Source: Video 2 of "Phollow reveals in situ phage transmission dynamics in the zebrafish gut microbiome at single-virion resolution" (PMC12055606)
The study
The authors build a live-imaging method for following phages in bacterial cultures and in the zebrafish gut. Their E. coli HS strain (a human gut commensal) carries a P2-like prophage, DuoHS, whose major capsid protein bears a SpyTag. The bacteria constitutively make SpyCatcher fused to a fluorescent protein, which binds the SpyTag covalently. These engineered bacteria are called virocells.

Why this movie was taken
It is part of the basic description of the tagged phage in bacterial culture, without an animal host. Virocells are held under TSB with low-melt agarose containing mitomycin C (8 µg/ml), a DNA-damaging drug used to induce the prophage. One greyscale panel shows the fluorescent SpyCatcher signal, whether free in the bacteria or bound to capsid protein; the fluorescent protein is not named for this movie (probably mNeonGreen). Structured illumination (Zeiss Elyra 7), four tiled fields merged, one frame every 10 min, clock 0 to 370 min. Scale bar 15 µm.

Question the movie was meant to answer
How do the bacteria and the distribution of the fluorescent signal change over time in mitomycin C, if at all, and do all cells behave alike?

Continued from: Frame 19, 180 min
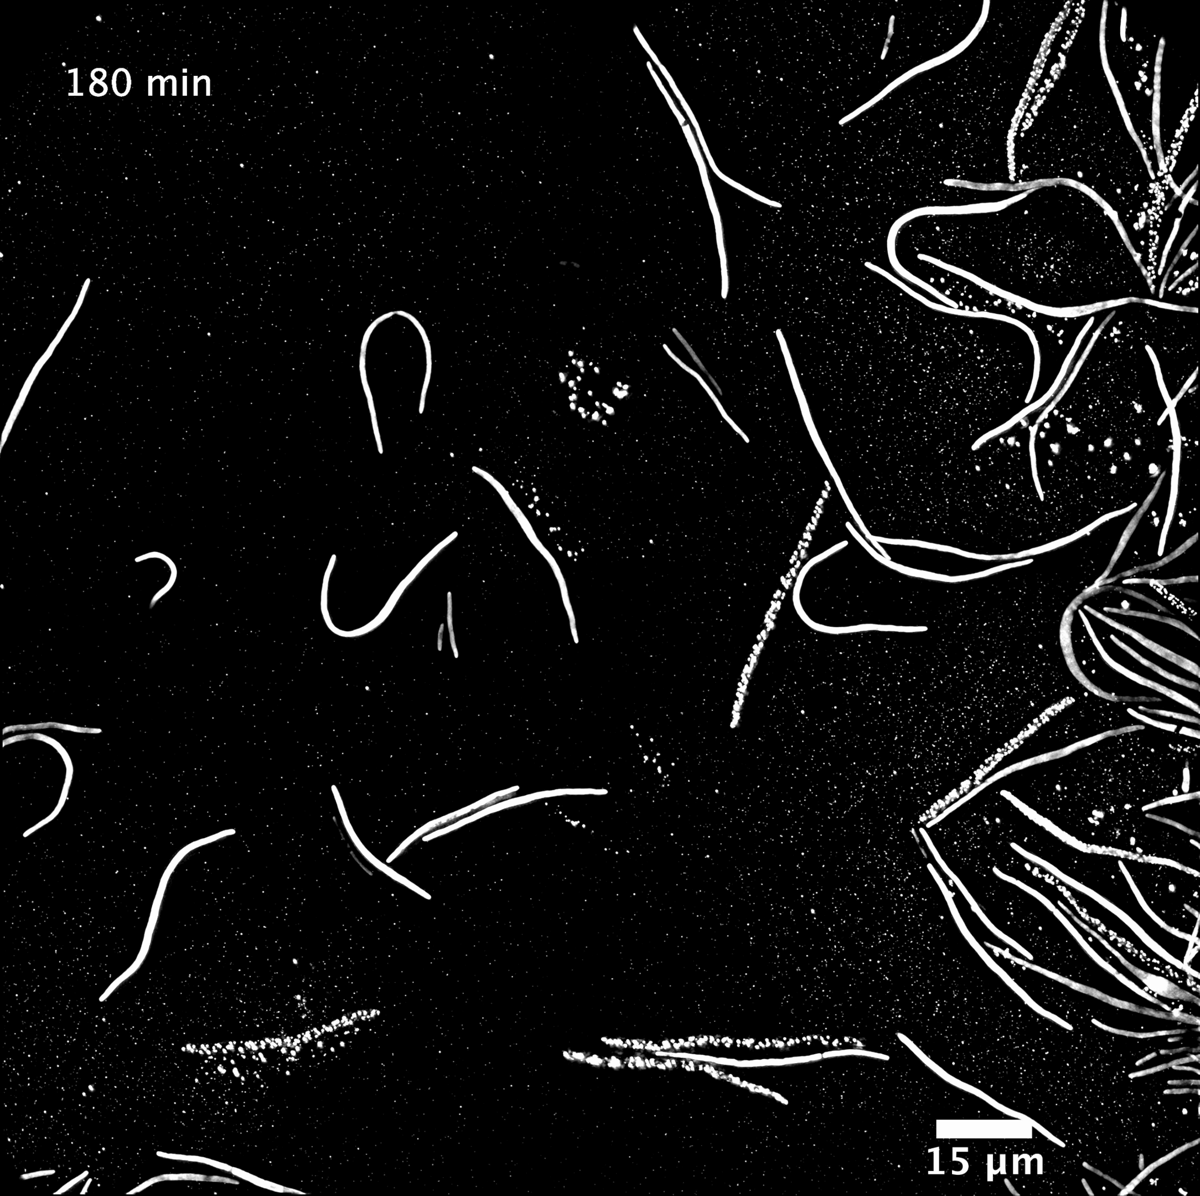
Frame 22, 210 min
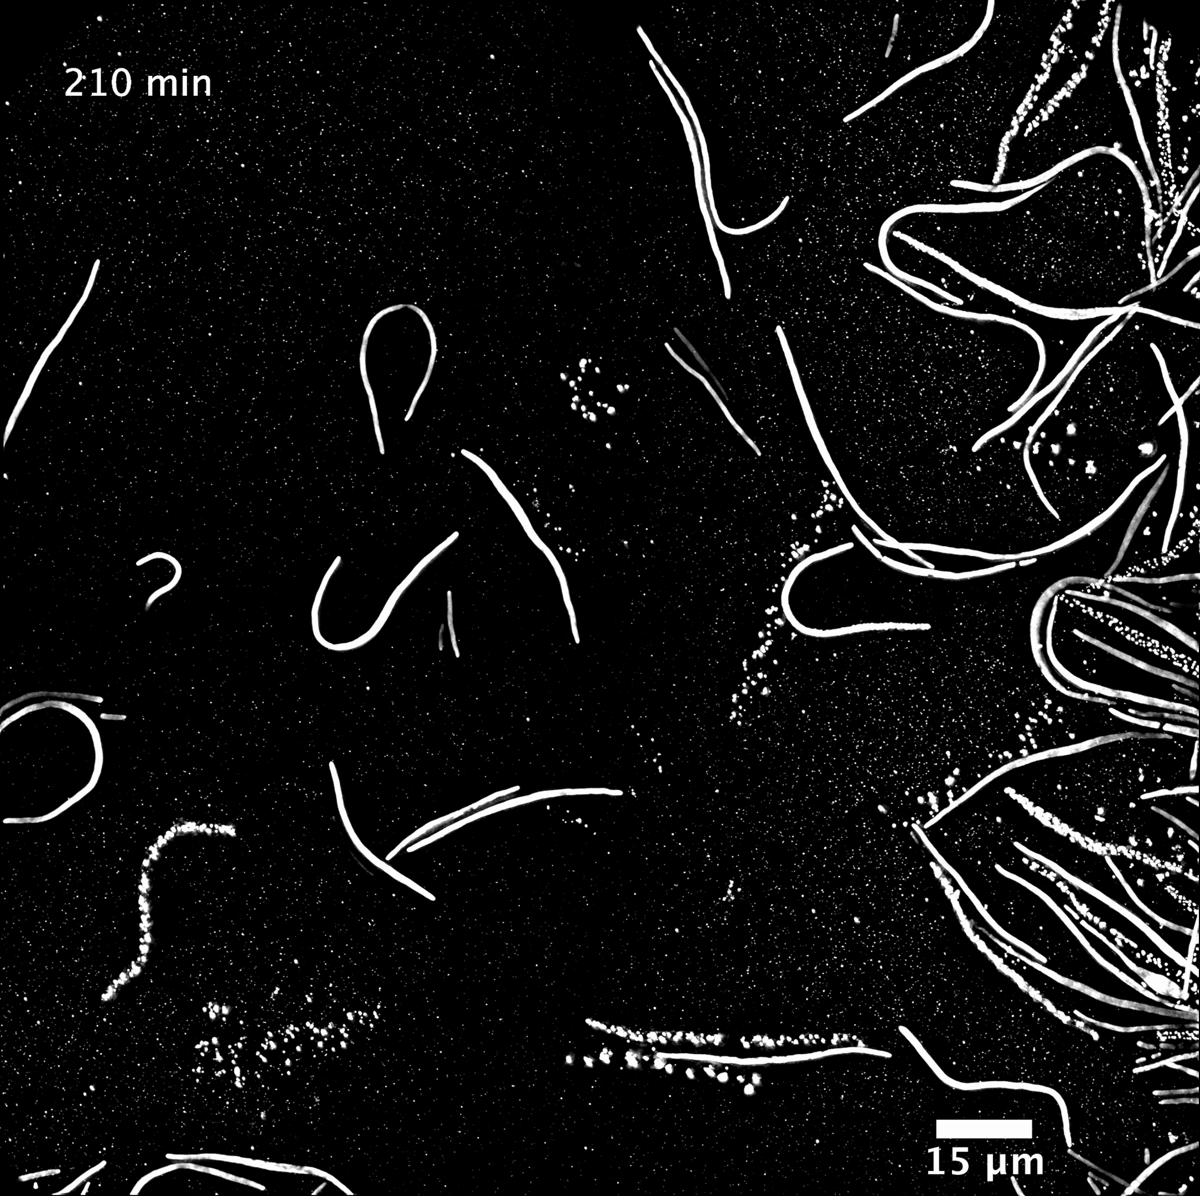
Each virocell now seems to pass through a distinct holding phase between capsid capture and release, and its length varies. The straight filament granular by 170 minutes keeps its rod shape through 200, then scatters by 210. The granular member of the angled pair and the lower array in the bundle, both converted by 180, also break up between 200 and 210, as does the array beside the first cloud of clumps near the bundle. Their delays are roughly 20–50 minutes. The bundle's upper array has been granular since 160 and still holds its outline at 210. P2-like phages generally lyse hosts with holin and endolysin, so a timed lysis step is likely, though neither protein is visible here. Several arrays loosen in one interval, but the field itself does not shift, so a disturbance of the whole gel is unlikely and coincidence is possible.

Induction itself remains staggered. The S-shaped filament turns granular by 190 and still holds together at 210, while the burst cells' neighbours stay smooth.

Smooth filaments keep elongating, bending or looping under the agarose. One pinches a short piece off its tip by 200, so occasional septation near a pole probably escapes the division block.

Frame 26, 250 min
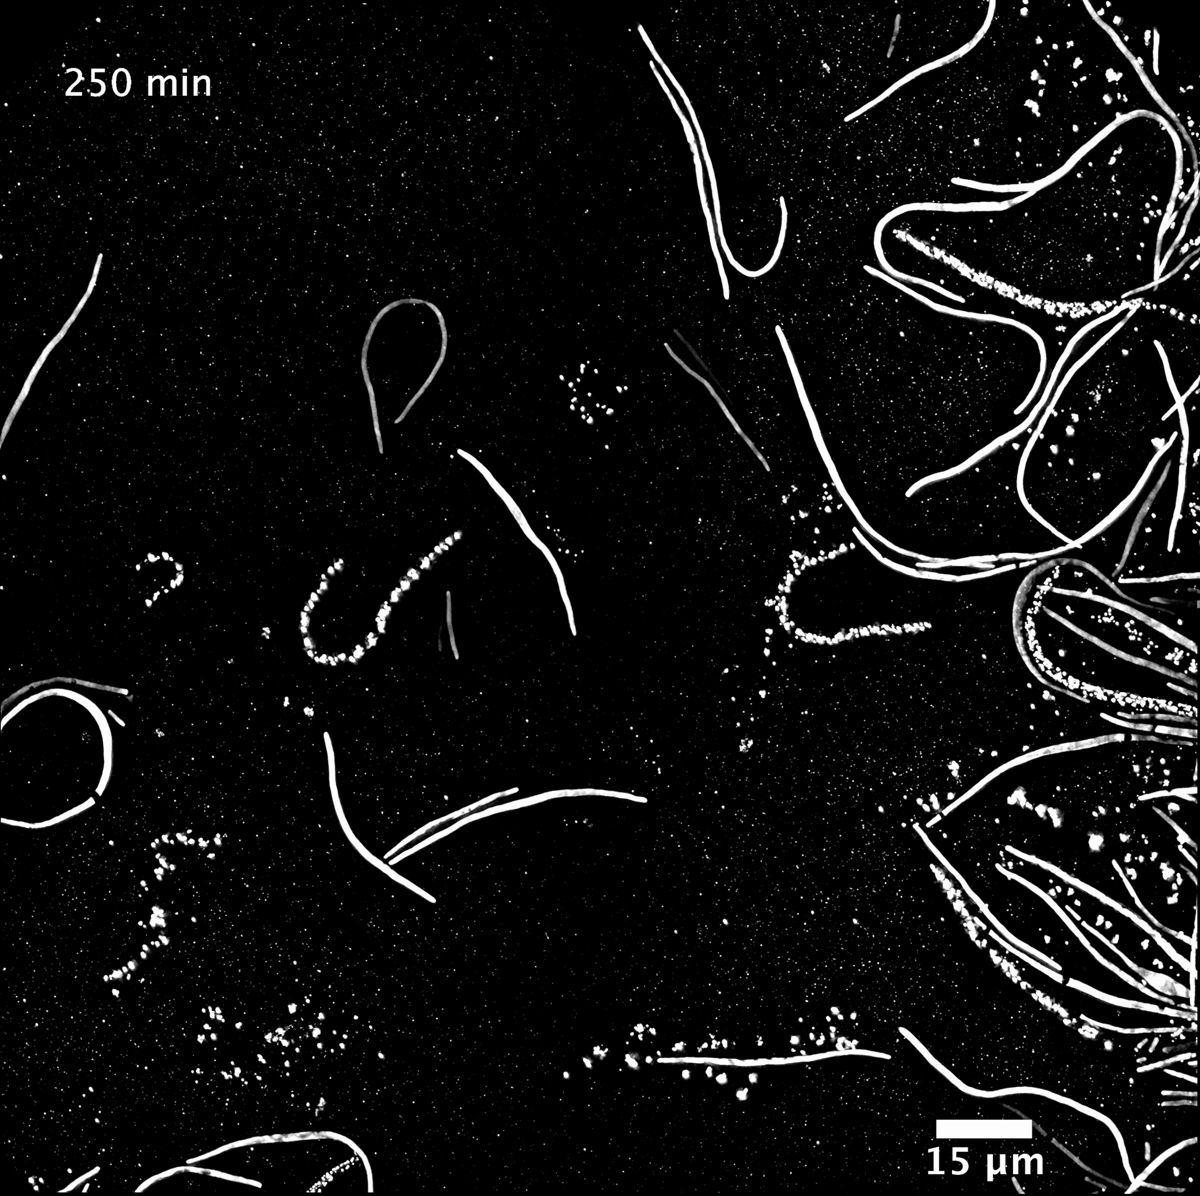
Capsid capture and release are now separated by widely different delays in different virocells. The S-shaped filament, granular by 190 minutes, keeps its shape through 240 and fragments only by 250; the upper array in the lower bundle, granular since 160, scatters by 220. Both held for about an hour, so envelope breakdown or confinement by the agarose probably differs between cells.

Meanwhile, new virocells enter the programme. A long filament in the crowded region and the hook-shaped one both convert by 220 and still hold their outlines 30 minutes later. The J-shaped filament turns uneven by 230 and is fully granular by 240. A small curved cell also converts by 240, but one end fades out of the focal plane, so its visible 12 µm is a minimum and says little about whether size matters. In the fan of crowded filaments, a smooth one becomes lumpy along its length by 250, probably an early conversion.

The survivors still grow, one tip advancing about 13 µm. The ring-shaped filament gains a dark gap by 250, with two separate ends, probably late septation. The looped filament and other unsaturated ones dim together without forming foci, which points to a shared cause such as bleaching or falling synthesis more than to leakage from one cell.

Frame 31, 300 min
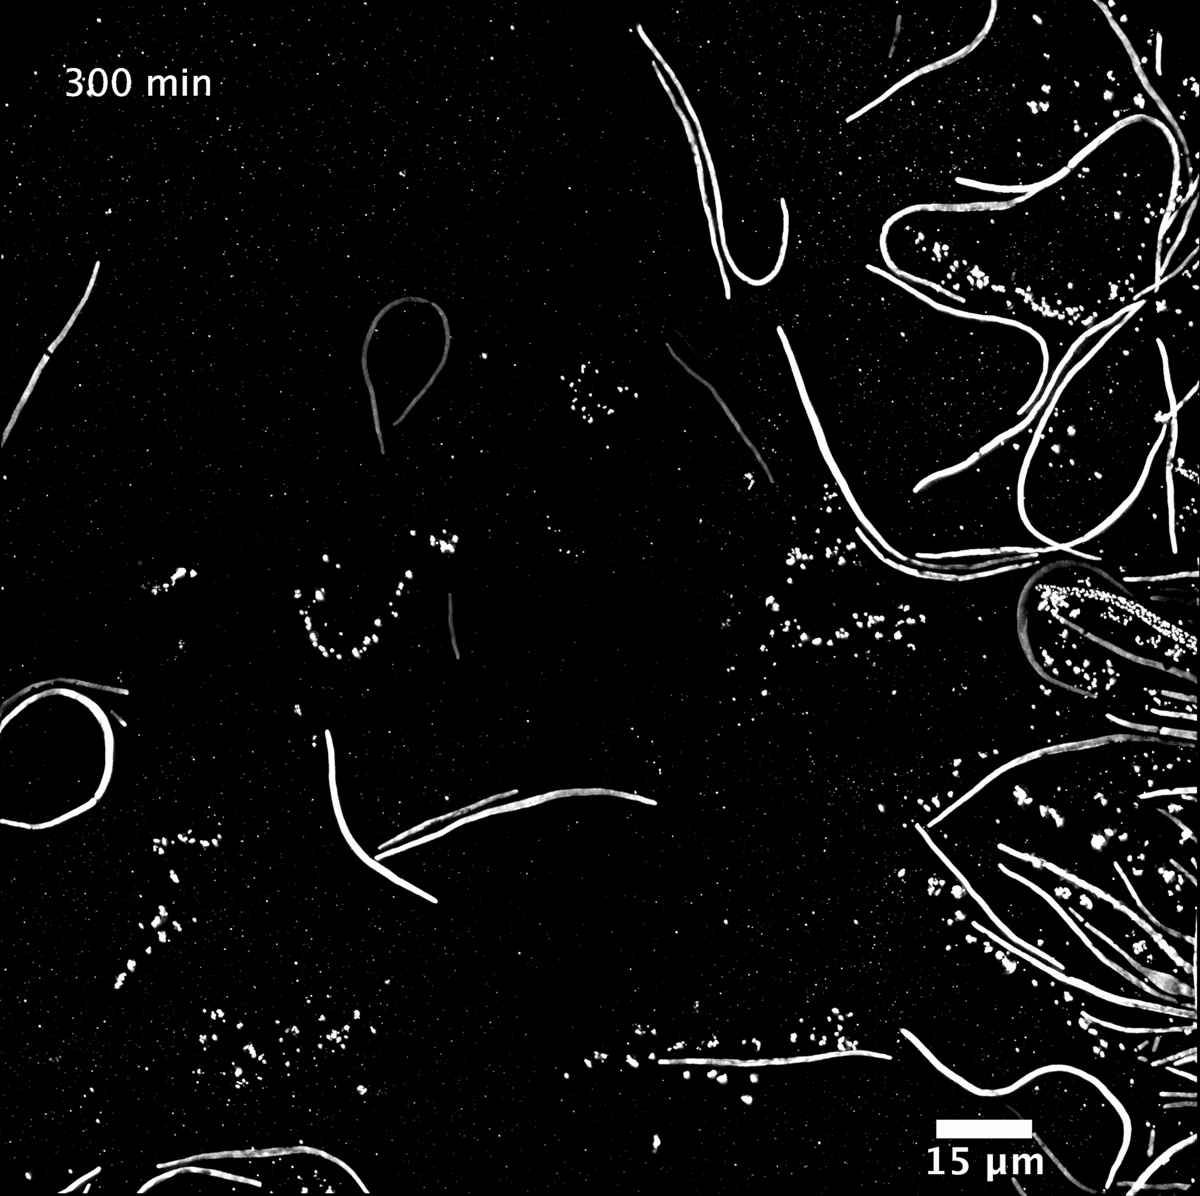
The lytic programme is now mostly finishing in cells that had already converted, with few new virocells entering it. The hook-shaped array breaks up between 250 and 260 minutes, and the J-shaped one stays intact until 270, then falls into spaced clumps by 280. Both held for about 30–50 minutes, within the range already seen. Two arrays among the crowded cells burst by 260, while another loosens gradually from 270. One crowded filament becomes granular by 290, so induction still occurs at a low rate, and the lumpy filament in the fan keeps its outline throughout.

One long filament, neighbour of the first central array, follows another route: bright and nearly smooth through 280, with only a mottled stretch near one end from 260, it is gone by 290, leaving no array or obvious clumps. Old clumps beside it stay sharp, so loss of focus is unlikely; it probably lysed and lost free SpyCatcher before detectable capsid assembly.

Most smooth survivors barely lengthen now, probably from accumulated damage or dwindling nutrients, though one still bows further. Fine specks fall to less than half while unsaturated filaments also dim, so bleaching probably adds to diffusion. Coarse clumps stay put, as expected for trapped or aggregated phage material.

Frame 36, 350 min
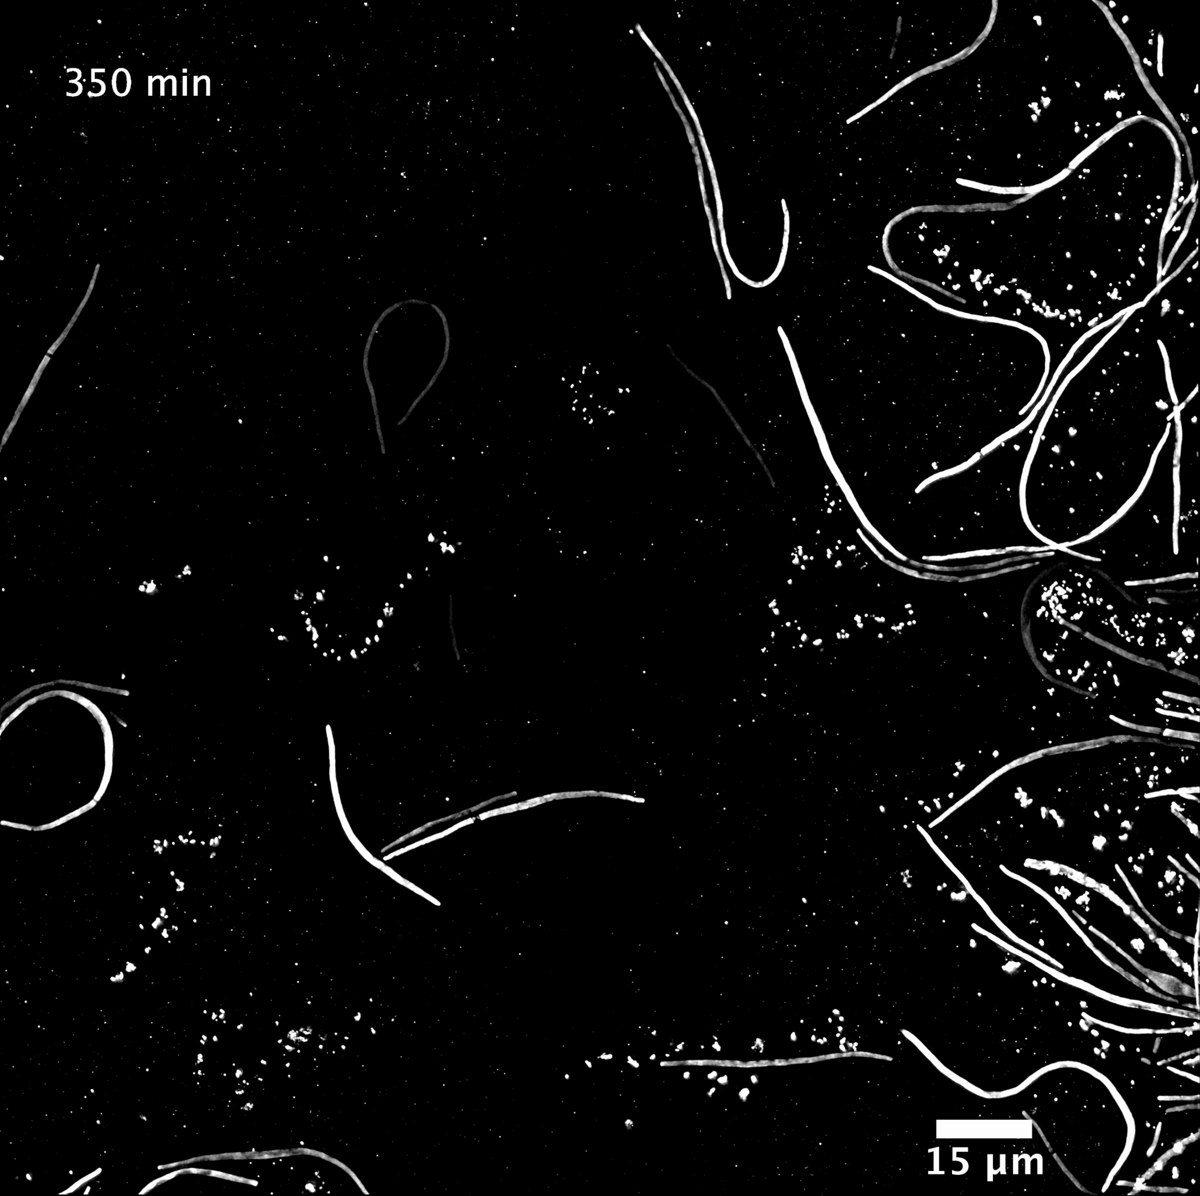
The lytic programme has nearly run out: the last visible arrays are finishing, and most surviving virocells have stopped growing. The densely granular array in the crowded region, converted by 290, holds its shape through 310 minutes, then scatters by 320. In the fan of filaments below it, the filament that has been lumpy since 250 grows coarser and broader from about 330, and its free end draws back several micrometres by 350. If the lumpiness marks capsid capture, its holding phase has lasted about 100 minutes, far longer than in other cells. Its envelope is probably failing, as in the first cell's broadened array, but its capsid-bound SpyCatcher is still confined. A neighbouring swelling, perhaps a weakened wall or overlapping cells, stays smooth throughout.

Smooth survivors show no clear elongation, and one gains a dark gap by 310, probably late septation or a break in the cytoplasm. Several already dim filaments, including the loop, fade further without forming foci. Because they fade together, bleaching or falling SpyCatcher synthesis is likelier than slow leakage from individual cells; saturation may hide similar fading in brighter cells. These cells have escaped visible lytic conversion, but whether they remain viable is unknown.

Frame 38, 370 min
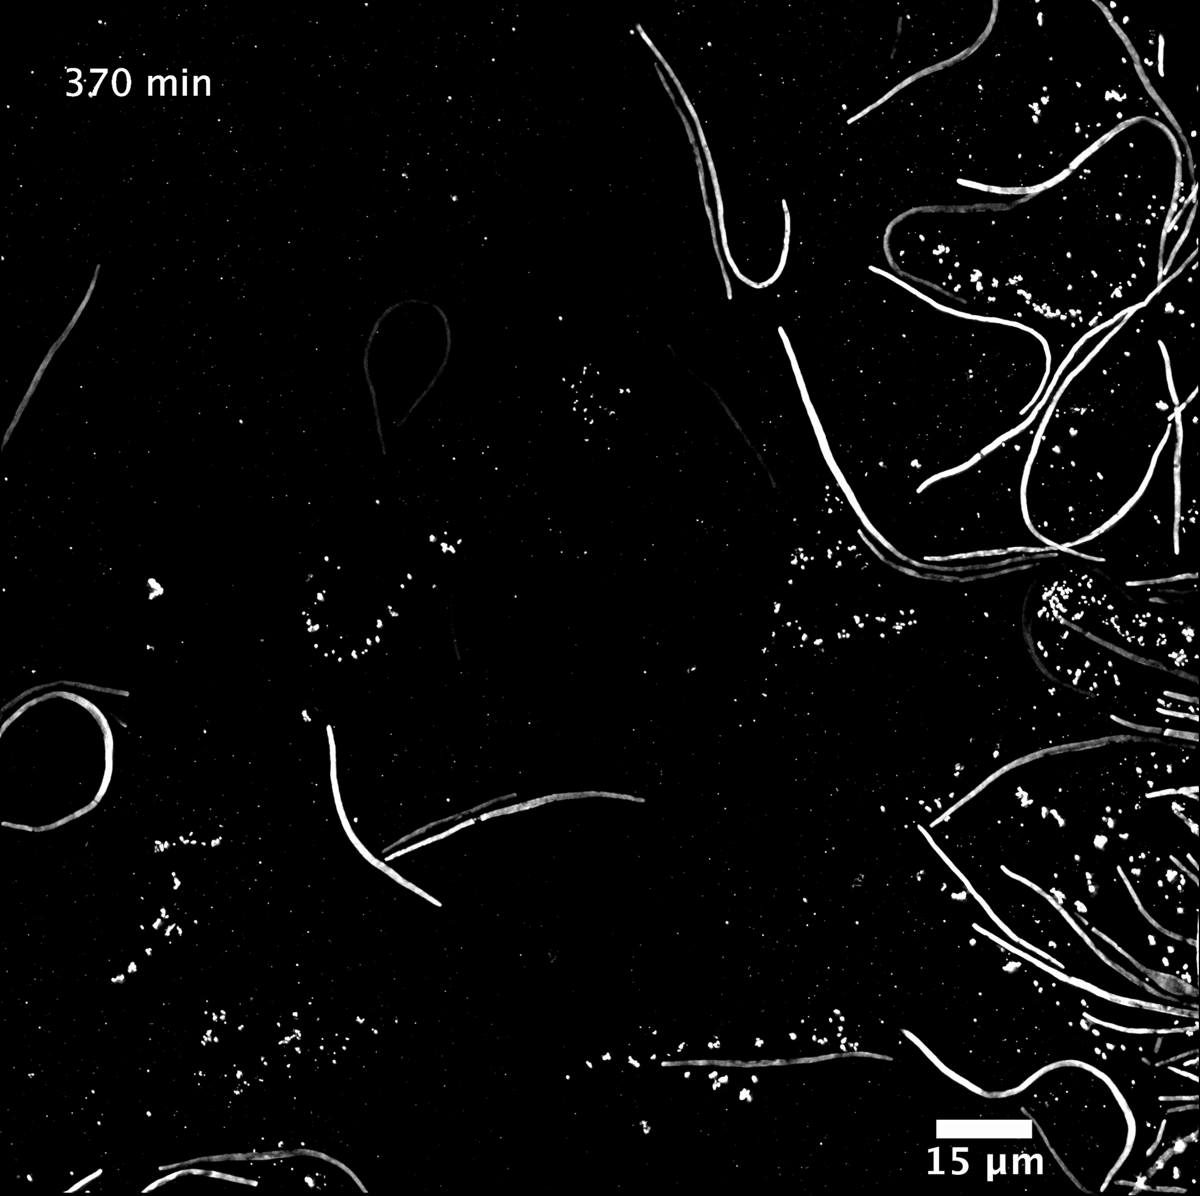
The last conspicuously granular virocell in the fan shows how the envelope can fail. Its long, broadened array is replaced by 360 minutes by a round, granular body just under 5 µm across, with a second compact mass near the filament's base. Loss of the rod shape suggests that peptidoglycan has been degraded, probably by phage endolysin, while a membrane still encloses the SpyCatcher-tagged capsids. Both bodies are gone by 370, leaving only scattered specks and clumps, so the membrane probably burst and released its contents. In E. coli, phage λ lacking its outer-membrane-disrupting spanins likewise leaves spheres once the wall is degraded [PMC10865782], and Pseudomonas aeruginosa cells lysed by a prophage-derived endolysin round up before exploding, usually within a minute [PMC4834629]. Similar rounding in other cells could therefore fall between frames.

The smooth survivors keep their length and arrangement. The loop and other faint filaments dim further without forming foci, still consistent with bleaching or falling synthesis, though leakage is not excluded. The film therefore ends with divergent fates under the same drug exposure: staggered lysis in some lysogens, and long, undivided filaments without visible capsid assembly in others.

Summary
The virocells carry DuoHS as a silent prophage and make fluorescent SpyCatcher constantly. In E. coli, DNA damage generally triggers the SOS response, which blocks division and can release prophages from repression. At 0 min the cells were short, smoothly labelled rods. By 50 min they were elongating with no clear new divisions, and by 130 min many were filaments about 20–30 µm long.

SpyCatcher first gathered into foci in one cell at 100 min, as expected when it binds SpyTagged capsid protein. That cell scattered into specks by 130 min, when eight to ten more had turned granular. Conversion was commonest between roughly 130 and 250 min and then became rare. Granular cells largely stopped growing and mostly held their outline for about 20–60 minutes, one perhaps for about 100, before breaking into drifting specks and persistent clumps. Phage lysis enzymes probably caused this breakdown. The last conspicuous array rounded up at 360 min and was gone by 370, leaving long, smooth filaments, some fading.

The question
The bacteria filament, and in many of them the diffuse SpyCatcher signal becomes granular and then disperses outside the cell. They do not behave alike: at 130 and 180 min, granular cells lie beside smooth neighbours, and at 300 and 370 min, clumps mark former cells while undivided filaments persist.

The movie answers clearly for the redistribution and its staggered timing, but only partly for the cause. It has no drug-free, prophage-free or untagged control, so mitomycin's role and the identity of the foci rest on the tagging design. Filamentation alone does not show induction: in Vibrio natriegens, prophage-free cells also elongate in mitomycin C, while tagged capsid protein forms particles in lysogens before lysis [PMC6696956]. The movie also cannot show whether specks are infectious or survivors viable. Saturation, changing display scaling and cells moving out of view prevent reliable counts.

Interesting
1. Some filaments never visibly convert, while the first cell to do so was only about 10–11 µm long. Prophage induction may have a variable threshold, or survivors may be too damaged to make capsids. The divergence is clear, its cause unknown. SOS and DuoHS reporters, plus drug washout, could distinguish these.

2. Capsid capture precedes release by a variable interval, and two cells form round bodies: a granular one at 360 min, and a smaller smooth one beside a short, non-growing pair at 110 min. Wall failure may precede membrane rupture, with phage enzymes likelier in the first case than the second. The delay is well supported; the rounding rests on two cells, so I am only moderately confident. Membrane dye, imaging every minute and lysis-gene mutants would test it.

3. The loop and other unsaturated filaments fade together after about 220 min without foci, which favours bleaching or reduced synthesis over leakage. One long filament behaves differently, vanishing between 280 and 290 min while debris beside it stays sharp; lysis without detectable capsid assembly is likely there, with moderate confidence. Propidium iodide, z-stacks, bleaching controls and DuoHS-cured cells would help.

